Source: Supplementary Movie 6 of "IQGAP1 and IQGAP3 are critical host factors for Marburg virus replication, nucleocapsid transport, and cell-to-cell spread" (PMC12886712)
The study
The authors knock out the scaffold proteins IQGAP1, IQGAP2 and IQGAP3, singly or together, in human hepatoma Huh-7 cells, infect the cells with Marburg virus (MARV), and examine several steps of the viral life cycle.

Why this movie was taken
It is one of five movies (6 to 10) used to follow nucleocapsids in control and IQGAP knockout clones. It is probably the control clone, being first in the series, but neither caption nor frames say so. Cells were infected with recombinant MARV expressing VP30-GFP (green), which labels viral nucleocapsids, seen as small particles about 1 µm long, and also accumulates in viral inclusion bodies, which are far brighter. Single panel; Leica DMI6000B live-cell microscope, 63x oil objective, 48 h after infection. One image every 500 ms for 100 s (200 frames). No scale bar or clock in the frames.

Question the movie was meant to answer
How do the nucleocapsids behave inside the infected cell over this time: whether they move, how fast, how far, and where in the cell?

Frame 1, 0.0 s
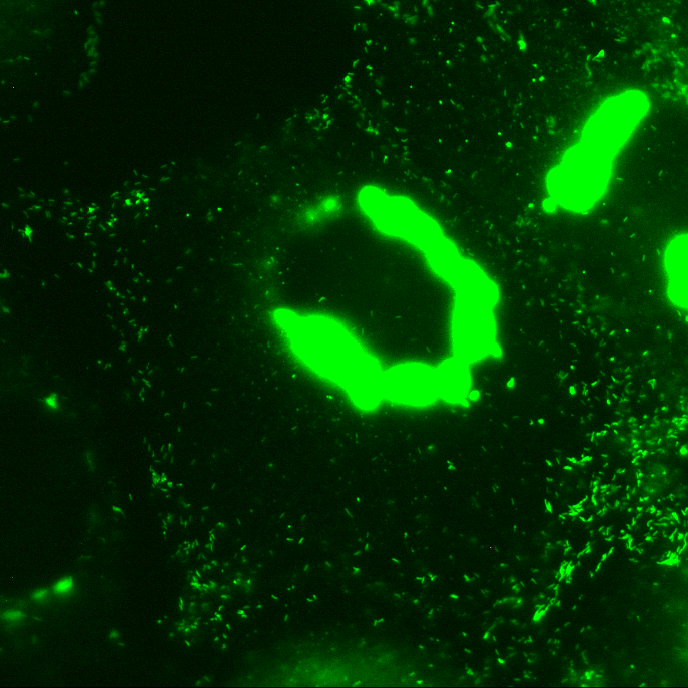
Marburg virus has turned this hepatoma cell into a nucleocapsid factory, and at 48 h infection is well advanced. VP30 binds the viral nucleoprotein-RNA complex, so VP30-GFP marks both the inclusion bodies, where in filoviruses RNA is replicated and nucleocapsids assemble, and the finished rod-shaped nucleocapsids. In the central cell, inclusions have apparently merged or packed into a lobed horseshoe around a dark oval that is probably the nucleus; saturation hides their internal structure and exaggerates their size. A neighbouring cell holds similar large inclusions.

Many individual rods have already left these sites. They lie sparsely in the cytoplasm near the horseshoe but crowd toward what look like the cell margins, most densely where the central cell seems to meet its neighbour, with some side by side in clusters. This suggests outward delivery and accumulation before budding, although without a membrane marker the cell borders are inferred.

In other work, Marburg nucleocapsids are moved by actin polymerisation toward the plasma membrane, where VP40 supports envelopment, and IQGAP1 is found at the rear of moving ones (PMC4199773); the need for Arp2/3 was shown for Ebola virus (PMC7407605). IQGAP loss might therefore alter this transport. One frame cannot separate travelling rods from parked ones; the coming 100 s should show speed, path length and location.

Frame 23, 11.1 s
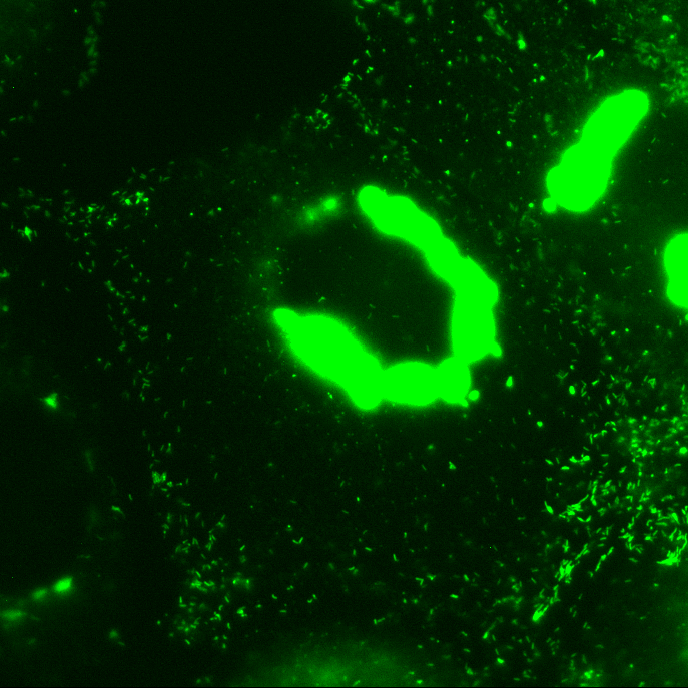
The nucleocapsids split into two behaviours: a large parked population and a smaller one that is actively travelling. In the dense field bordering the neighbouring cell, and along the opposite margin, many rods and clusters keep their place and orientation for 11 s. They are probably held in cortical actin or at the membrane awaiting envelopment, though some could be virions already budded and stuck to the surface.

The travelling rods are mostly faint and follow continuous paths. In the broad cytoplasm beneath the horseshoe, single rods run along lines that fan out from it, at typically 0.2 to 0.3 µm/s and at most 0.4 to 0.5 µm/s (scaled from the 1 µm rod), covering up to about 5 µm. Marburg nucleocapsids averaged about 0.3 µm/s in other work (PMC4199773), so actin-driven transport fits. The traffic runs both ways: about as many rods head toward the horseshoe as away from it, so there is no visible net export. Thin rods also cross the dark oval, probably in cytoplasm above or below the nucleus.

The inclusions keep their outline.

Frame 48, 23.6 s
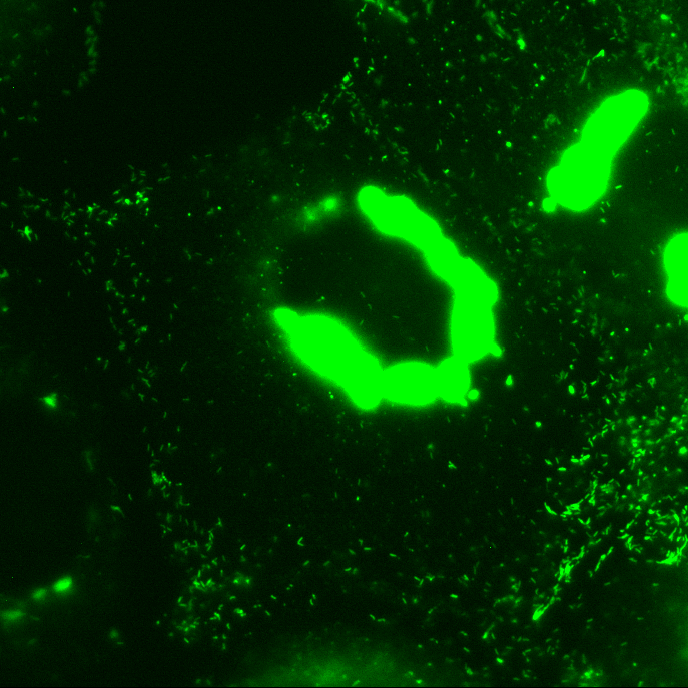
Nucleocapsids keep travelling through the cytoplasm while the margin population stays parked for a second interval. In the dense field at the neighbouring cell, the long clusters hold position and orientation, now for over 20 s, with no gain in stock. Beneath and beside the horseshoe, faint rods again run both outward and inward, typically near 0.25 µm/s; one on the side with the horseshoe's opening moves about 6 µm outward in 12 s. Compact bright bodies in the same cytoplasm barely shift, so bulk flow or stage drift cannot carry the rods.

Beside the blunt end of the neighbour's inclusion, three rods sharpen out of a hazy patch in the cytoplasm at about 8 to 13 s, so they rose into focus there rather than being released. From about 15 s they move in single file along the inclusion's edge, following one another as if on a shared track, perhaps one actin structure. The leading rod then turns away from the edge into open cytoplasm by the end of the interval, while the others stay close to the inclusion. The inclusions themselves do not visibly change.

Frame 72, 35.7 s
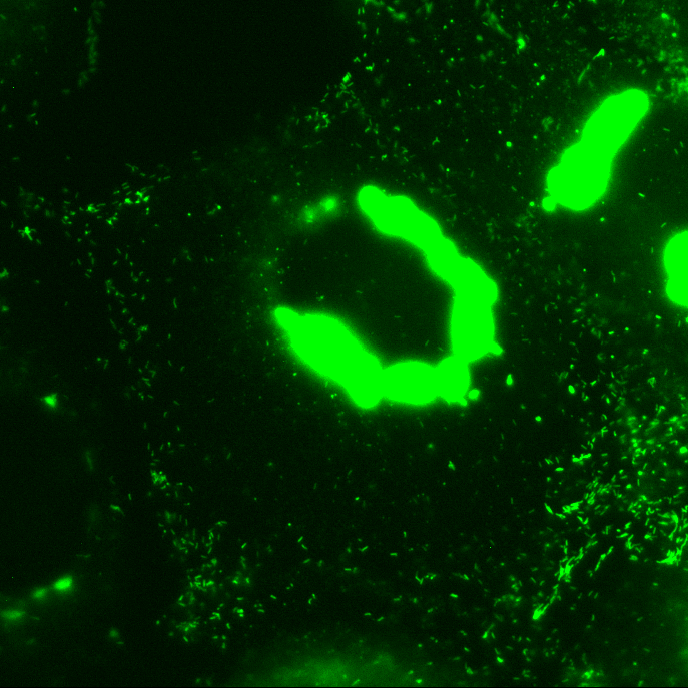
The nucleocapsid that led the file along the neighbour's inclusion now gives a clean run of its own. It slides away into open cytoplasm, covering a little over four rod lengths, about 4 µm, in 12 s. It starts at about 0.45 µm/s and slows below 0.2 µm/s toward the end, and its long axis turns to follow its curving path. Motion along its own axis on a smooth path favours propulsion from behind over tumbling, although actin is not visible. The two rods behind it go the other way, edging into the glare of the inclusion and disappearing.

This run is one of many. Beneath the horseshoe, as many rods travel toward the inclusion as away from it, again typically at 0.2 to 0.3 µm/s. From about 31 to 35 s one inbound rod points end-on into the horseshoe's base and then vanishes in its glare, so it either joined the inclusion or passed over or under it. The long clusters at the cell border remain parked, now for over 35 s, and the inclusions look unchanged.

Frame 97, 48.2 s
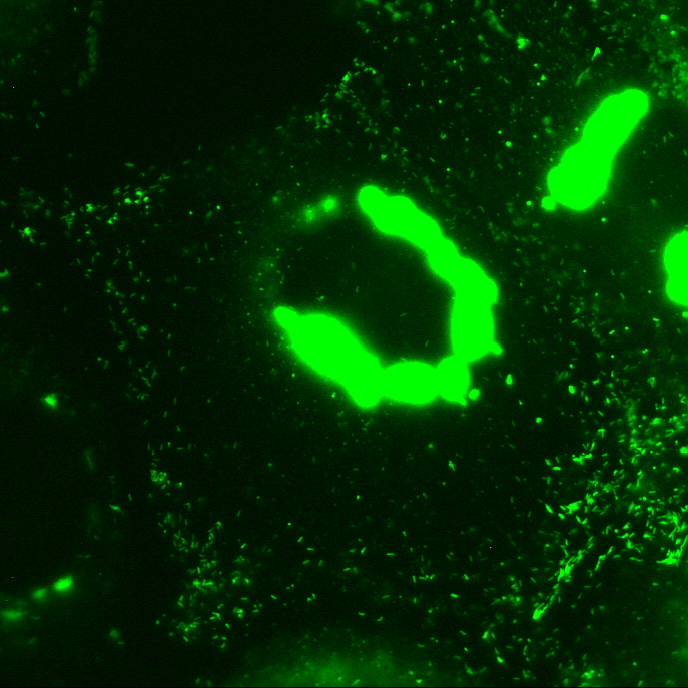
The infected cells look close to a steady state: nucleocapsids keep travelling, but the stock in each compartment does not visibly change. Individual rods can be followed through the interval. Beneath the horseshoe, two faint ones run outward by nearly 5 µm in 12 s, at about 0.4 µm/s, one having started near the edge of the inclusion's glare. Others go inward, including one that ends at the horseshoe's outer side at about 45 s. Outward and inward runs are equally common there, so the lack of a shared heading is two-way transport rather than random reshuffling. The rod that left the neighbour's inclusion speeds up slightly again and starts to blur out of focus.

Between the horseshoe and the neighbour's inclusions, long runs are fewer and many faint rods jostle within small patches. The margin stock is not uniformly fixed: the long clusters at the border persist, now past 48 s, but some single rods beside them have shifted or turned. No budding is seen. Balanced two-way traffic could explain the stable distribution, though slow turnover would look the same.

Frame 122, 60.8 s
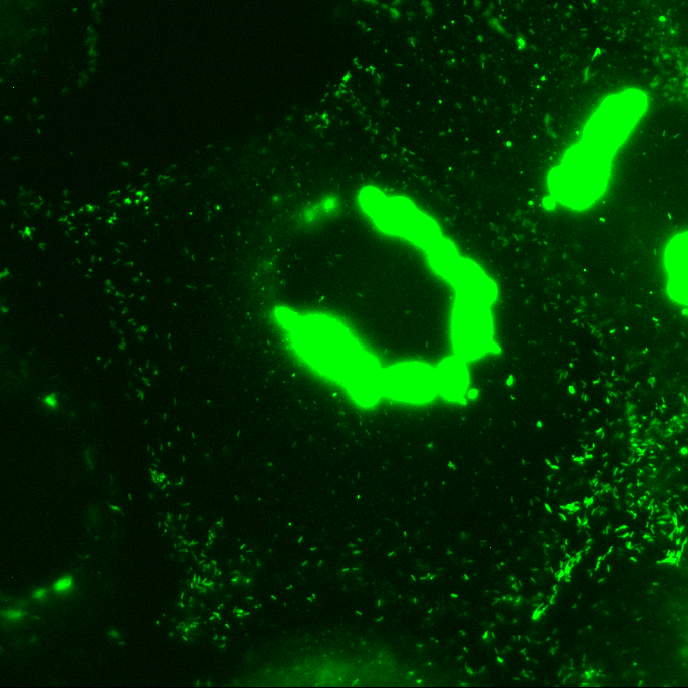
A nucleocapsid now appears to leave an inclusion. From about 51 s a rod projects end-first from a pointed corner of the horseshoe on the side facing the neighbour, separates from it at about 56 s and moves on into the cytoplasm. No rod was visible outside that corner just before, so release is the simplest reading, although a rod sliding out from above or below the inclusion would look the same.

Near the neighbour's second, rounder inclusion a rod sharpens at about 55 to 59 s. It is the one that earlier left the elongated inclusion: it blurs, keeps drifting the same way and comes back into focus, so it is an arrival from elsewhere and not a new release.

In the cytoplasm beneath the horseshoe, many bright lone rods keep nearly the same position and tilt for 12 s, while fainter rods travel among them in both directions. Held and travelling rods therefore share the same part of the cell. The held ones are probably at the ventral cortex or membrane, so parking needs neither a cluster nor a margin. The long border clusters persist past 60 s.

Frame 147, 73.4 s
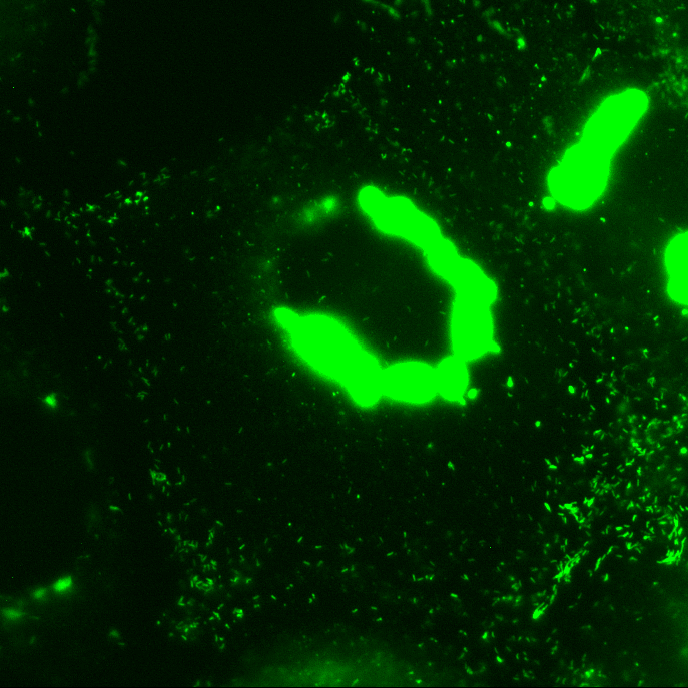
Nucleocapsid transport continues without redistributing the stock: the long border clusters have persisted for over 70 s, and many lone rods beneath the horseshoe still hold place and tilt. Around them, faint rods run at about 0.2 µm/s, with inward runs somewhat more common than outward ones in this interval. One inbound rod reaches the rounded end of the horseshoe's upper arm, pointing into it, at about 65 s and is then lost in the glare. Rods also travel parallel to the straight free edge of the central cell, as they would along cortical actin bundles. Traffic back toward inclusions suggests that leaving one does not commit a nucleocapsid to the margin.

The clearest local change is at the inner edge of the dense border field, where a diffuse streak shifts and breaks up and the rods just beneath it are rearranged while brighter clusters nearby stay put. Nucleocapsids there may be carried by a moving membrane fold or cortical patch outside the focal plane, though rods moving through focus would look similar. The inclusions are unchanged.

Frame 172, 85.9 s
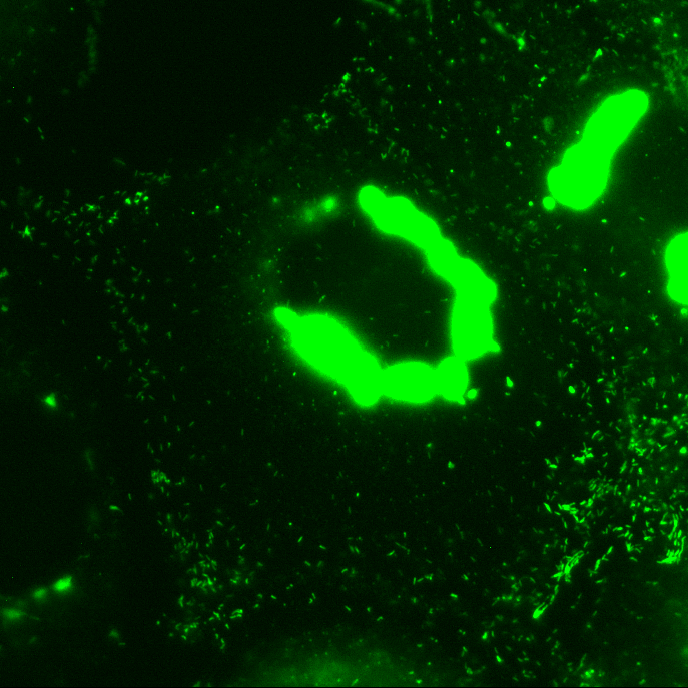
Nucleocapsid traffic continues over the same fixed background, and the balance beneath the horseshoe now leans outward. One rod that passed close beside a compact body near the horseshoe runs about 5 µm in 12 s, at 0.4 µm/s, toward the border field. Another travels inward parallel to the cell's straight free edge at about the same speed. Between the horseshoe and the neighbour's inclusions, long runs are fewer, and faint rods mostly turn and jostle within small patches.

The long border clusters have lasted over 85 s in place, but the rods inside one of them look rearranged, fanned into near-parallel strands. Holding may therefore be loose, with nucleocapsids tethered as a group in cortical actin or a membrane fold yet able to pivot, although a small focus shift could also separate them.

The small round body against the blunt end of the neighbour's inclusion neither merges with it nor moves off. Ebola virus inclusions behave as liquid organelles in other work (PMC10288931); here any fusion is slower than this interval, or hidden by saturation.

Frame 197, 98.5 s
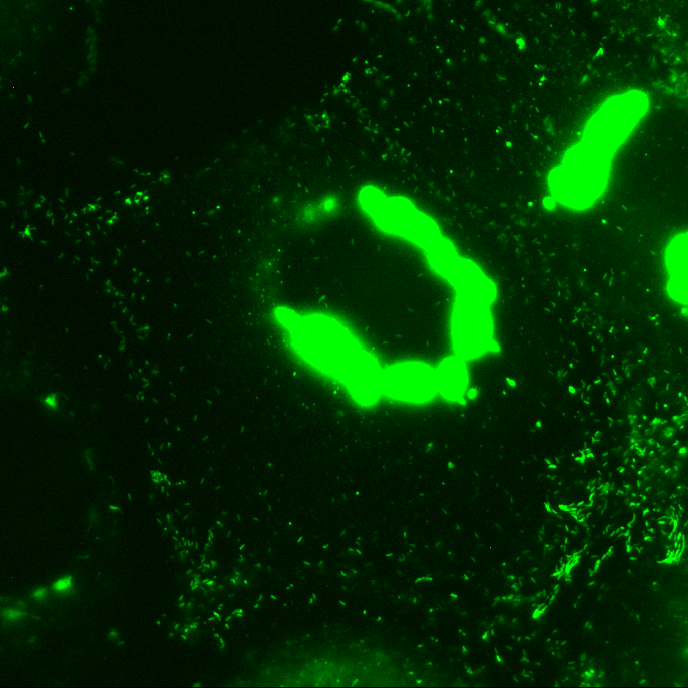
Some nucleocapsids now reach the border field. A rod that ran outward past the compact body near the horseshoe comes up beside the inner edge of the border clusters by about 98 s. It covered some 12 µm in just over 30 s at about 0.4 µm/s. Another, outbound since about 27 s, has gone nearly 20 µm and is also beside border clusters. The rod that emerged from the horseshoe's corner at 51 to 56 s is still moving outward, more than 10 µm away. Outward delivery is thus seen directly for a few rods, although rods also travel inward in similar numbers over the movie.

The long border clusters and many lone rods beneath the horseshoe have held for nearly the whole movie, and the border stock has not grown measurably. Inside the clusters some strands shift slightly, which fits loose tethering. In other work Marburg virus buds mostly at filopodia (PMC4199773), so these aligned groups might be rods collected in such protrusions; without an actin or membrane marker this is a guess. Inclusions keep their outlines, and no budding is seen.

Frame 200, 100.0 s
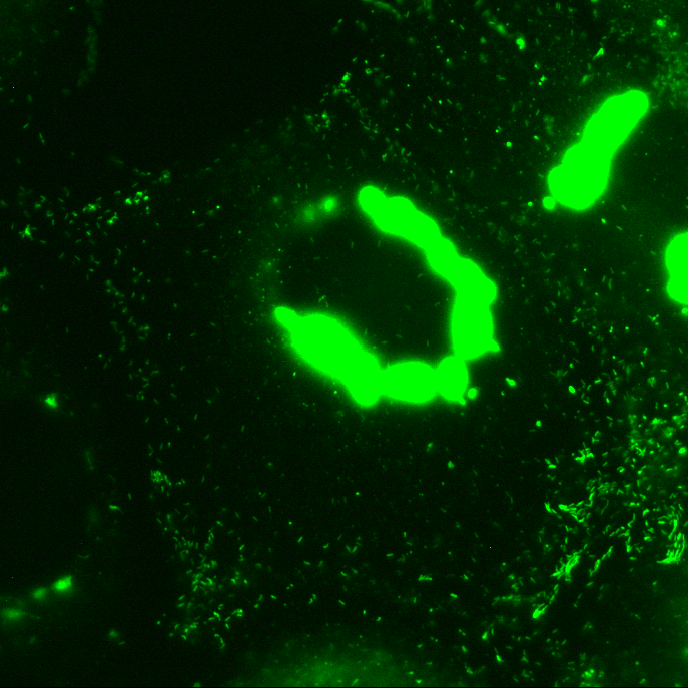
Nothing in the infected cells visibly changes in this last 1.5 s, and that fits the transport rates. A nucleocapsid at a typical 0.2 µm/s moves only 0.3 µm, about a third of its length, and one at 0.4 µm/s about 0.6 µm, so rods should keep recognisable positions. Most do, including those between the horseshoe and the neighbour's rounder inclusion. Only some of the faintest there shift, fade or appear, which is more likely tumbling or movement through focus than transport.

The border clusters, the bright lone rods beneath the horseshoe and the inclusions all hold their places. The movie therefore ends with a held stock, mainly at the margins and on what may be the ventral surface, and with single rods still travelling through the same cytoplasm in both directions. It gives a usable distribution of speeds and path lengths for this cell, but an IQGAP effect would need the same measurements compared between identified clones.

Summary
Marburg virus had already filled these hepatoma cells with large inclusions and released nucleocapsids before the movie began, and VP30-GFP marks both. In filoviruses, inclusions make RNA and assemble nucleocapsids, which actin then carries to budding sites. From 0 to 100 s the inclusions, including a lobed horseshoe around the probable nucleus, kept their overall arrangement. Their saturated area shrank by about 8%, probably through bleaching.

Throughout, faint single rods travelled along continuous paths, many on lines fanning out from the horseshoe, others parallel to the cell's straight free edge or across the oval. Runs toward and away from the horseshoe were about equally common. From 15 to 36 s, rods moved in file along the neighbour's inclusion, and their leader left into open cytoplasm. At 51 to 56 s a rod emerged end-first from a corner of the horseshoe, and others ended at it (about 31 to 35 s and 65 s). By 98 s a few outbound rods lay beside the border clusters. Meanwhile most bright rods and the border clusters held their places, although strands fanned by 86 s. The border stock did not grow, and no budding was seen.

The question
Largely answered for this cell. Nucleocapsids divide into a held majority, mostly bright, at the margins and beneath the horseshoe, and a travelling minority, mostly faint, in the same cytoplasm. Directed runs of over 2.5 µm had a median speed near 0.2 µm/s, with most between 0.07 and 0.4 µm/s and short stretches near 0.5 µm/s. Typical runs covered about 5 µm and the longest about 20 µm, many cut short by crowding, focus or the end of the movie. These values assume a 1 µm rod, so the scale may be off by some 20%. On the longer runs the rod's long axis lay within about 8° of its heading in half of the measurements, which supports propulsion along the axis. The speeds match actin-driven transport of Marburg nucleocapsids, 0.3 µm/s over about 16 µm in other work (PMC4199773), but actin is not seen here. Between the inclusions, long runs were fewer and confined jostling commoner. Any IQGAP effect needs comparison with identified clones.

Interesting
1. Transport runs both ways, whereas other work describes movement from the cell centre to the margins (PMC4199773). Propulsion may lack a compass, with rods trapped once they meet the membrane. The inward runs are clear; the explanation is a guess. Labelled actin and VP40, with tracks scored for heading and for capture at the margin, would test it.

2. Held rods lie among travelling ones, both in border clusters and well inside the apparent edge of the central cell. They may be docked at the ventral membrane, loosely tethered in filopodia or folds, or be virions already budded. I am fairly sure they are held, but not of their depth. TIRF with VP40 and membrane markers, and glycoprotein staining without permeabilisation, would separate these.

3. Rods appear to leave and to enter the glare of inclusions. The departure at 51 to 56 s looks like release and the arrivals like return, but passage above or below would look the same. Low-exposure confocal stacks with photoconverted inclusions would decide whether exchange is two-way.

